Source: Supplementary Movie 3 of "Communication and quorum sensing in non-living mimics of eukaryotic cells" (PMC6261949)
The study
The authors make microcapsules with a porous polymer membrane around a clay-DNA hydrogel 'nucleus' that holds DNA templates. E. coli lysate-based transcription-translation reagents (TX-TL) are supplied from outside. They test gene expression in these capsules and whether proteins can act as signals between them. No living cells are filmed.

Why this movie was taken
A two-stage gene circuit was split between two capsule types, which were mixed. Activators carry the template for T3 RNA polymerase; their membranes are labelled with rhodamine B (magenta). Reporters have unstained membranes and carry a T3-driven template for TetR-sfGFP, a green fluorescent fusion protein, plus a plasmid with an array of tetO sites that TetR can bind. Single panel: brightfield (grey) merged with rhodamine B (magenta) and sfGFP (green), on a spinning disk confocal microscope. The printed clock runs from 0 to 160 min over 17 frames (about 10 min apart if evenly spaced). Scale bar 25 µm.

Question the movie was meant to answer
Does green reporter fluorescence change over time in a mixture of the two capsule types and, if so, in which capsules, where within them, and when?

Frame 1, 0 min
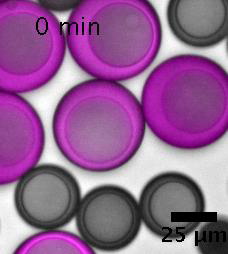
The two-stage circuit has produced no detectable output yet: neither the reporters' hydrogel nuclei nor the fluid between capsules shows TetR-sfGFP signal. The mixture divides one gene cascade between two kinds of cell-mimic. Activators, identified by their rhodamine-labelled polymer membranes, hold the template for T3 RNA polymerase. The smaller, unstained reporters hold T3-driven TetR-sfGFP DNA and the tetO array plasmid. In both, a thick membrane encloses a paler round core, the clay-DNA nucleus that keeps the templates in place.

TX-TL machinery from outside should enter through the porous membrane, transcribe the activator template and translate the polymerase. T3 polymerase would then have to leave, diffuse across the gap and enter a reporter, since E. coli RNA polymerase does not normally read T3 promoters. Only then could reporters make TetR-sfGFP, which tetO sites could retain in the nucleus by binding.

The capsules sit within micrometres of each other, some touching, so diffusion across the gaps should be quick. Any delay would more likely reflect two rounds of expression, sfGFP maturation and passage through membranes and gel. The dark reporters set a baseline but cannot show whether activators have already begun making polymerase, which is not fluorescent.

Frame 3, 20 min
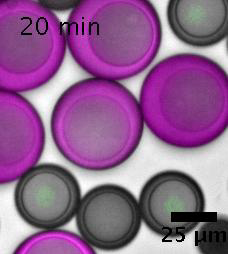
The two-stage cascade has now delivered its output: between 10 and 20 min, three reporters accumulate enough TetR-sfGFP to detect, while the activators and surrounding fluid show none. Activators have probably made T3 RNA polymerase and released it to the reporters, though this movie has no activator-free control to rule out leaky expression.

TetR-sfGFP forms a soft central patch well inside each reporter's membrane instead of filling the pale core. Free protein would spread through that space, so tetO binding in the DNA gel probably concentrates it, although local synthesis could contribute. My earlier note probably equated the whole core with the nucleus; the core looks more like the capsule lumen, with a smaller gel inside.

The reporter between two responders remains dark, so distance from activators is a poor explanation. It may have little DNA, a nucleus outside the focal plane, or slower expression.

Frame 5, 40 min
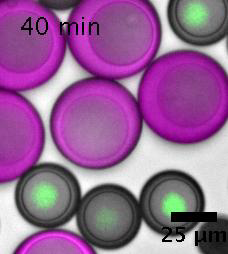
The reporters are still making TetR-sfGFP and retaining it: all three early responders brighten at 30 min and again at 40 min, so TX-TL resources are evidently not yet exhausted. Each T3 RNA polymerase that arrives can transcribe the template repeatedly, so a modest supply probably yields a large output.

Even at this higher level the fusion protein stays in the central nucleus, with little visible in the surrounding lumen. That strengthens the case for capture on tetO sites over local synthesis alone, since unbound protein should diffuse out within minutes. The activators show no signal, but they lack the tetO array, so a little freely diffusing reporter protein could pass through them undetected.

The reporter that was dark at 20 min turns on, faintly at 30 min and clearly by 40 min, so it does have a working nucleus. Less DNA or a slightly out-of-focus nucleus could delay its detection without any delay in signal arrival.

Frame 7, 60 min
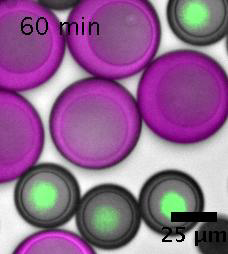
The reporters keep expressing TetR-sfGFP an hour in, so both T3 RNA polymerase and TX-TL supply probably remain sufficient. The three early responders brighten again by 50 min, when the centres of their nuclei are already at the display's ceiling, so further gains there are hard to read. Their patches also widen by 2 to 3 µm between 40 and 60 min. Clipping of the bright centre contributes, but the late reporter, still well below the ceiling, also broadens at half height from about 10 to 12 µm. Either tetO sites are filling toward the nuclear edge or dim rims are only now rising above the display floor.

The late reporter is the better gauge now: its nucleus brightens at each step yet stays dimmer than those of the two reporters it touches. Because they share the same fluid, the difference probably lies in its DNA content or nuclear position. I earlier took its signal as proof of its own expression, but its tetO sites could also be capturing protein leaked from its neighbours.

Activators and fluid still show no detectable signal, so any unbound TetR-sfGFP remains dilute.

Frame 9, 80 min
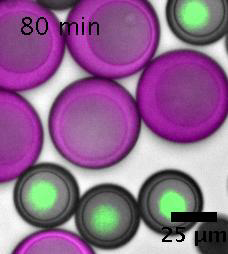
The reporters are still adding TetR-sfGFP at 80 min. The late reporter shows this best: its nucleus is brighter at 70 min and again at 80 min. sfGFP matures within minutes, so maturation of old protein is unlikely to sustain this rise. Continued synthesis is the likelier source, made in this reporter or captured from its neighbours. TX-TL supply therefore probably has not run out.

The late nucleus brightens in place, its half-height width holding at 12 to 13 µm, as expected if a fixed DNA gel with unfilled tetO sites is loading throughout. The early responders, already clipped at the display ceiling, all show slightly broader bright patches, by about 0.7 to 1.5 µm, whether or not they touch an activator. Given the late nucleus's steady width, I now favour clipping over sites filling outward as the cause of that widening.

The reporters' lumens, the activators and the fluid still show no clear signal, so there is no sign yet of binding sites overflowing.

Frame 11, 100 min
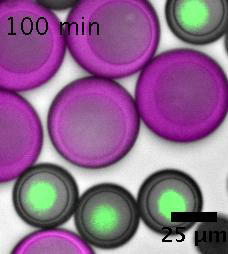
The late reporter is still loading TetR-sfGFP onto its nucleus at 100 min, so synthesis probably continues well over an hour after the first output appeared. Its centre reaches the display ceiling by 90 min, but the whole nucleus still gains: its displayed signal rises by about a fifth between 80 and 100 min, even with the brightest part clipped. Its rim is now a better gauge than its centre. The early responders' bright plateaus also creep outward, by about half a micrometre, which suggests that their rims are loading slowly too.

This continued rise shows that the late nucleus was not held at its earlier, dimmer level by a shortage of tetO sites. Fewer expression templates or an off-focus nucleus could still explain its lag. It has not necessarily caught up, because clipping hides how much protein its neighbours hold.

All four nuclei keep their signal central, with none clear in the lumens, activators or fluid, so capture still appears to keep pace with supply.

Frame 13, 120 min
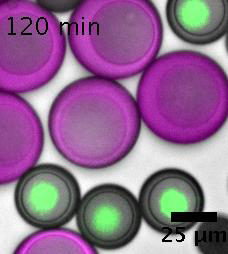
The reporters keep adding TetR-sfGFP two hours in, but visible gains in the nuclei are now small. The late reporter brightens by 110 min and then hardly changes by 120 min. Because its centre is clipped, that pause says little about its true rate. The three early responders' nuclei widen by no more than about 0.5 µm, so their loading may be slowing, although clipping and a sharp gel edge would both hide further gain.

A faint TetR-sfGFP haze now seems to appear outside the nucleus, in the lumen and over the membrane of the late reporter and of the early responder beside activators. It is barely above baseline at 120 min. It could be free protein as tetO capture stops keeping pace with supply, or stray light from nuclei that are still brightening behind the clipping. Either reading would favour continued synthesis over exhausted supply. In another E. coli cell-free system, expression ran steadily for hours and levelled off only after about 6 h (PMC6700315), so depletion at 2 h is not the default expectation.

None of the nuclei visibly loses protein, and the fluid shows no signal.

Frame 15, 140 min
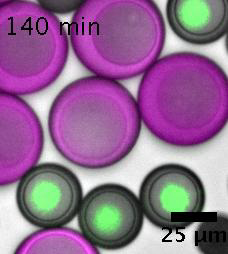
TetR-sfGFP now shows outside the nuclei: by 130 min, and more clearly at 140 min, a faint haze spreads through the lumens and over the membranes of the three neighbouring reporters. The reporter apart from that group shows little of it. The haze is strongest beside each nucleus and fades outward, so it could be free protein escaping tetO capture or stray light from nuclei still gaining behind the clipping. Both imply that TetR-sfGFP is still accumulating. The late reporter agrees, its bright plateau growing by over a third in area since 120 min.

The early responder farthest from the activators drifts about 2 µm, probably passively, since neighbours also shift slightly. Most of the apparent widening of its nucleus comes from moving out from behind the scale bar; unobstructed nuclei widen by only 0.2 to 0.6 µm. Its nucleus travels with it, keeping an off-centre place inside the membrane, so the gel does not wander freely in the lumen and carries its bound protein along.

The fluid shows almost no signal. Activators cannot be scored for so faint a haze against their rhodamine.

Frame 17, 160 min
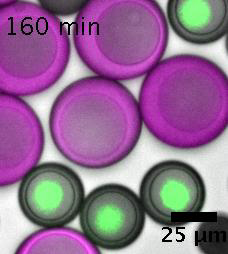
The reporters hold their TetR-sfGFP and are probably still adding to it at 160 min. The late reporter's bright plateau grows by about another fifth in area since 140 min. The haze outside the nuclei strengthens most visibly: it now tints the lumens and membranes of the three neighbouring reporters, faintly reaches the fourth and is just detectable in the fluid around the group. An unstained capsule cut off by the field edge stays untinted beside that fluid, so a uniform rise in background is unlikely.

The haze falls smoothly from nucleus through lumen and membrane to fluid, without a brighter band at the membrane. That fits free protein leaking outward as tetO sites fill, or stray light from brightening nuclei, better than protein sticking to the polymer. It gives no support to exhausted TX-TL.

The nuclei nevertheless stay far brighter than anything around them. TetR is known to bind tetO tightly when no tetracycline is present, and a GFP reporter does not degrade in a similar E. coli cell-free system (PMC6700315), so retention is expected. The reporter farthest from the activators drifts about 2 µm further, and its nucleus again travels with it.

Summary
The mixture divides one gene cascade between two kinds of cell-mimic. Activators probably use TX-TL to make T3 RNA polymerase, which leaves through the porous membrane, enters reporters and transcribes TetR-sfGFP. The reporter protein then appears to concentrate on tetO DNA in the gel nucleus.

Reporters are dark at 0 min. Three accumulate detectable TetR-sfGFP between 10 and 20 min. A fourth, lying between two of them, is faint at 30 min and clear by 40 min. The early nuclei reach the display ceiling by about 50 min and the late one by 90 min, after which only their edges can be read. These keep creeping outward to 160 min. From about 120 min a faint haze also appears outside the nuclei, in lumens and over membranes, and by 150 to 160 min in nearby fluid. Accumulation therefore probably continues, and the movie does not show TX-TL running down. No nucleus visibly loses protein. Tight TetR-tetO binding, known from other work, would explain such retention.

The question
Yes. TetR-sfGFP rises strongly, and only in reporters: all four with a visible nucleus respond, and activators show no patch. It concentrates in a patch within the lumen that fits the DNA-gel nucleus. The 0 and 20 min frames bracket the first responses, 30 and 40 min show the late reporter, 80 to 100 min show continued loading, and 120 to 160 min show the haze. Activators cannot be scored for a signal as faint as that haze, nor can two unstained capsules cut off by the field edge be scored as responders.

The movie answers where and when clearly, to about 10 min, but not whether a plateau is reached, because of clipping. It does not by itself prove T3 polymerase signalling or tetO capture, which need mixtures lacking activators or the tetO array.

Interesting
1. Touching reporters respond differently: one lags its two neighbours by 10 to 20 min. In the paper's single-stage movie, cell-mimics carrying their own T7-driven gene also start at different times, about 30 to 50 min, so no activator signal is needed to produce such a spread. The lag is clear but its cause is uncertain; template content is a candidate. That single-stage output appears no earlier than this two-stage one, so the second stage adds no obvious delay, although display settings may differ. Measuring DNA per nucleus in z-stacks, and adding capsules with tetO but no expression template, would test these ideas.

2. The late haze fades from nucleus to lumen to membrane to fluid, and is strongest in the group of three reporters. Protein overflowing filled tetO sites is one explanation; stray light from brightening nuclei is another. A similar faint fluid tint arises after about 140 min in the single-stage movie. I am confident of the rise, not the cause. The unclipped sfGFP channel, with empty capsules and untagged sfGFP, would test it.

3. The reporter farthest from the activators drifts about 6 µm over the movie, two-thirds of it after 120 min, while its nucleus keeps its off-centre place. Neighbours also shift by a few micrometres, so passive movement is likely. The gel may be attached to the membrane or resting on the capsule floor. Rotating capsules and z-stacks would distinguish these.

